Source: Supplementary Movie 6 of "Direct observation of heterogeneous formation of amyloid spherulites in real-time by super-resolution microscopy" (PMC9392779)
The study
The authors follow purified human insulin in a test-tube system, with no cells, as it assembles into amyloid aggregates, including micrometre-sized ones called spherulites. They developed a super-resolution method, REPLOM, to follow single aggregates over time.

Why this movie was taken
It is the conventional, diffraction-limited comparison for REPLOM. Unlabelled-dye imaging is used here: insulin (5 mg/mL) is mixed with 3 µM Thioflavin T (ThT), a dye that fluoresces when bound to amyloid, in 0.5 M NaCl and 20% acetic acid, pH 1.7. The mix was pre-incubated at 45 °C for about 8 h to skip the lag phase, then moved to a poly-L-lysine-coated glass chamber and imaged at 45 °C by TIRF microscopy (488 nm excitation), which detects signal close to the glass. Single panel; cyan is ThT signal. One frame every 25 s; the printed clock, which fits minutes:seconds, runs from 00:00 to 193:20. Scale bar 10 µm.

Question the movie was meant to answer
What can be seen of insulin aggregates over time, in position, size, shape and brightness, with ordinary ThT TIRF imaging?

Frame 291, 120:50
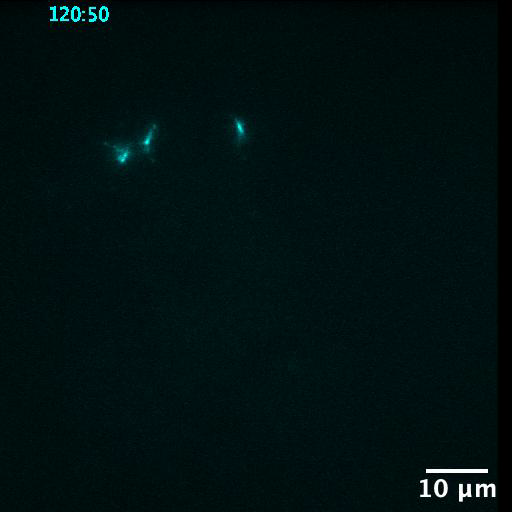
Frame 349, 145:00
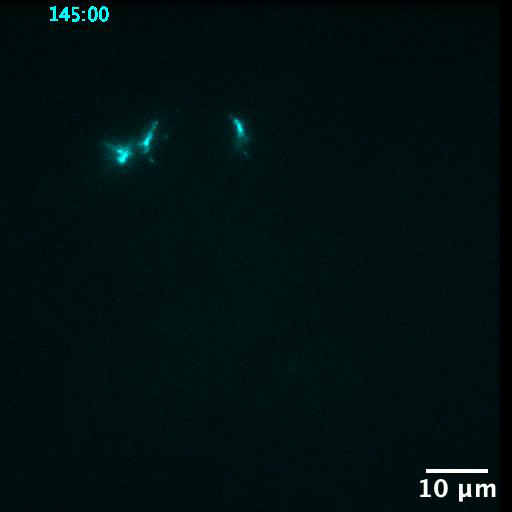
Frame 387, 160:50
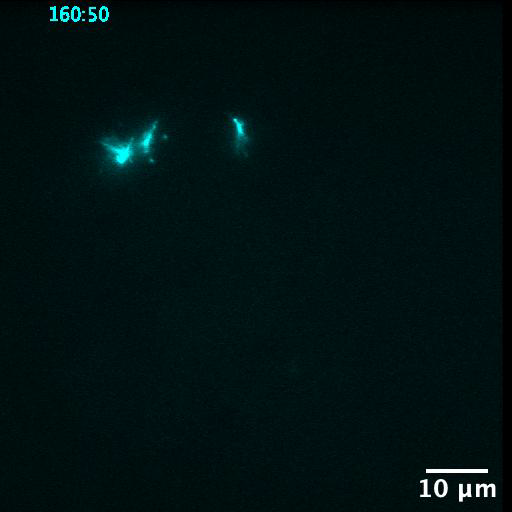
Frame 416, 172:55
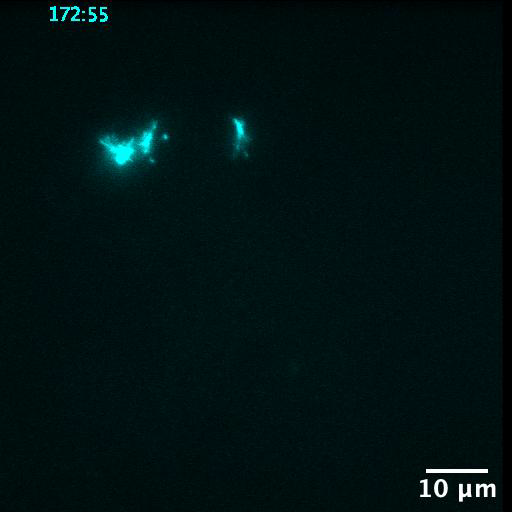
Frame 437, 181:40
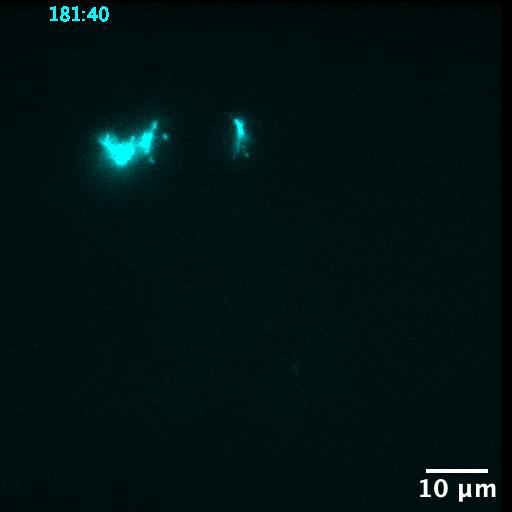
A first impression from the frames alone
Arms set the outer reach first, then amyloid fills between them at nearly fixed reach. Seen: the older outgrowth is traceable from about 114:00 and the second arm from about 150:00. ThT signal then fills the V from the base upward while both tips barely advance. Inference: new fibrils branch from or seed on the sides of existing ones, so mass gain becomes uncoupled from elongation. This scaffold-then-infill order would make mean radius a poor measure of aggregate mass. Display saturation and halo can exaggerate the filling.

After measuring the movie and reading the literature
Insulin clump brightens in place; infill mostly saturation
In the one lobed insulin clump studied, two arms stay nearly fixed in length while the clump gets about seven times brighter, but until late in the film the gap between them brightens no faster than the rest, so most of the apparent filling-in is the picture reaching its brightness ceiling.

First, the limits. There are no raw unclipped data, no measured point spread function and no depth information, so mass and mechanism cannot be tested. The infill claim rests on one lobed aggregate.

Insulin spherulites are three-dimensional and TIRF sees only the face near the glass. The first reader saw two arms set the outline, then amyloid fill the V, and proposed side-branching on a scaffold.

The fixed reach holds for both arms of this aggregate. The left tip stays at 3.5-3.85 µm from frame 285 to 381, creeping to 4.3 by 429; the right tip stays near 3.1 µm from 369. Signal rises at least 6.9-fold from frame 275 to 416, with drift of half a pixel at most. Of three aggregates in the field, two behave so: the middle one lengthens from 5.2 to 5.9 µm while brightening several-fold. The right one lengthens early and then fluctuates, so it does not support the claim.

The order 'arms, then infill' is not supported. The V already carried signal at frame 275, before the right arm was distinct. From frame 335 to 400 the wedge rises 2.92-fold, the south-side control 2.94, the right arm 2.94, the left arm 3.74, and the strip above the left arm, outside the V, 4.04. Synthetic infill would have been detected. Frame 400 multiplied by 3.23 and clipped gives a saturated wedge fraction of 0.80, against 0.77 seen at frame 462, so display clipping accounts for most of the visible filling.

Some results go the other way. From frame 387 to 430, in unclipped pixels, the wedge rises 2.28-fold against 1.98 south and 2.02 in the right arm, though no more than the left arm (2.24) and less than the outer strip (2.95). Earlier start frames predict late saturation less well. A weak late infill is therefore possible. The wedge is also about twice as bright as its mirror region, so it is not empty halo.

The right tip brightened in a step within two frames. Inference: a fibril moved into the illuminated layer, so time of appearance need not be time of growth.

Other movies are localisation plots: one of four gains density at constant reach, three of four extend as they fill.

The paper's Fig. 5a already draws reach first and density later, Fig. 5b space-filling branching, and Supplementary Fig. 10 count lagging area. The review file says ThT is too bright for structure or area. Verdict: stable reach with brightening is seen; the distinctive infill is mostly a display effect.

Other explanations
1. Real infill by branching or side seeding, preferentially between arms: about 15% as main cause. For: late wedge gain of about 15%; wedge signal survives deconvolution with assumed point spread functions (upper wedge 6 to 73, south 3 to 30, frames 275-416, f=0.5, s=8), where its 335-416 rise (5.6x) slightly exceeds the left arm's (5.1x). Against: over 335-400 deconvolved wedge rises no more than either arm in any setting except one small margin against the right arm at 362-400; strip outside the V, above the left arm, rises fastest in the raw pixels. Mechanism untested.
2. Pure optical halo with no wedge material: about 5%. Against: raw wedge 99 vs mirror region 47 at frame 416. For: halo widens everywhere, and the deconvolved south control rises as fast or faster in several settings, so the correction is imperfect.
3. Material moving or growing into the TIRF layer, so parts become visible rather than form: contributor. For: stepwise right-tip rise, 1 event. No depth data.
4. Drift or changed display scaling: not the cause; background 15-18, drift <=0.5 px.

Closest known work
Nearest opened: PMC9392779 (source). Same: insulin spherulites, reach-then-density scheme (Fig. 5a), branching to space-filling, lateral thickening, ThT over-brightness. Left as new: only tip and wedge measurements on one aggregate in Movie 6. PMC12079458 (opened, passages): same group, REPLOM with betaine/proline, two rates for anisotropic growth; no wedge infill in the passages read. PMC4772699 and PMC11789549 (abstracts only): lysozyme spherulites with needles; metal-organic sheaf/spherulite growth with side-facet secondary nucleation. Andersen 2009 on amyloid branching: cited in the review file, not found in searches, not opened.

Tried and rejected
Absolute-threshold radii rejected as tip measures: all directions expand with brightness and halo. Drift and display rescaling rejected as causes. Deconvolution used assumed point spread functions and is only supporting; one attempt failed on an argument name. First localisation-plot analysis found axes in one movie only, redone in a check. Added at checking: the other two aggregates, bootstrap errors, unclipped-pixel late test, and Fig. 5. My earlier wording that the wedge simply keeps pace throughout was narrowed to before about frame 400.

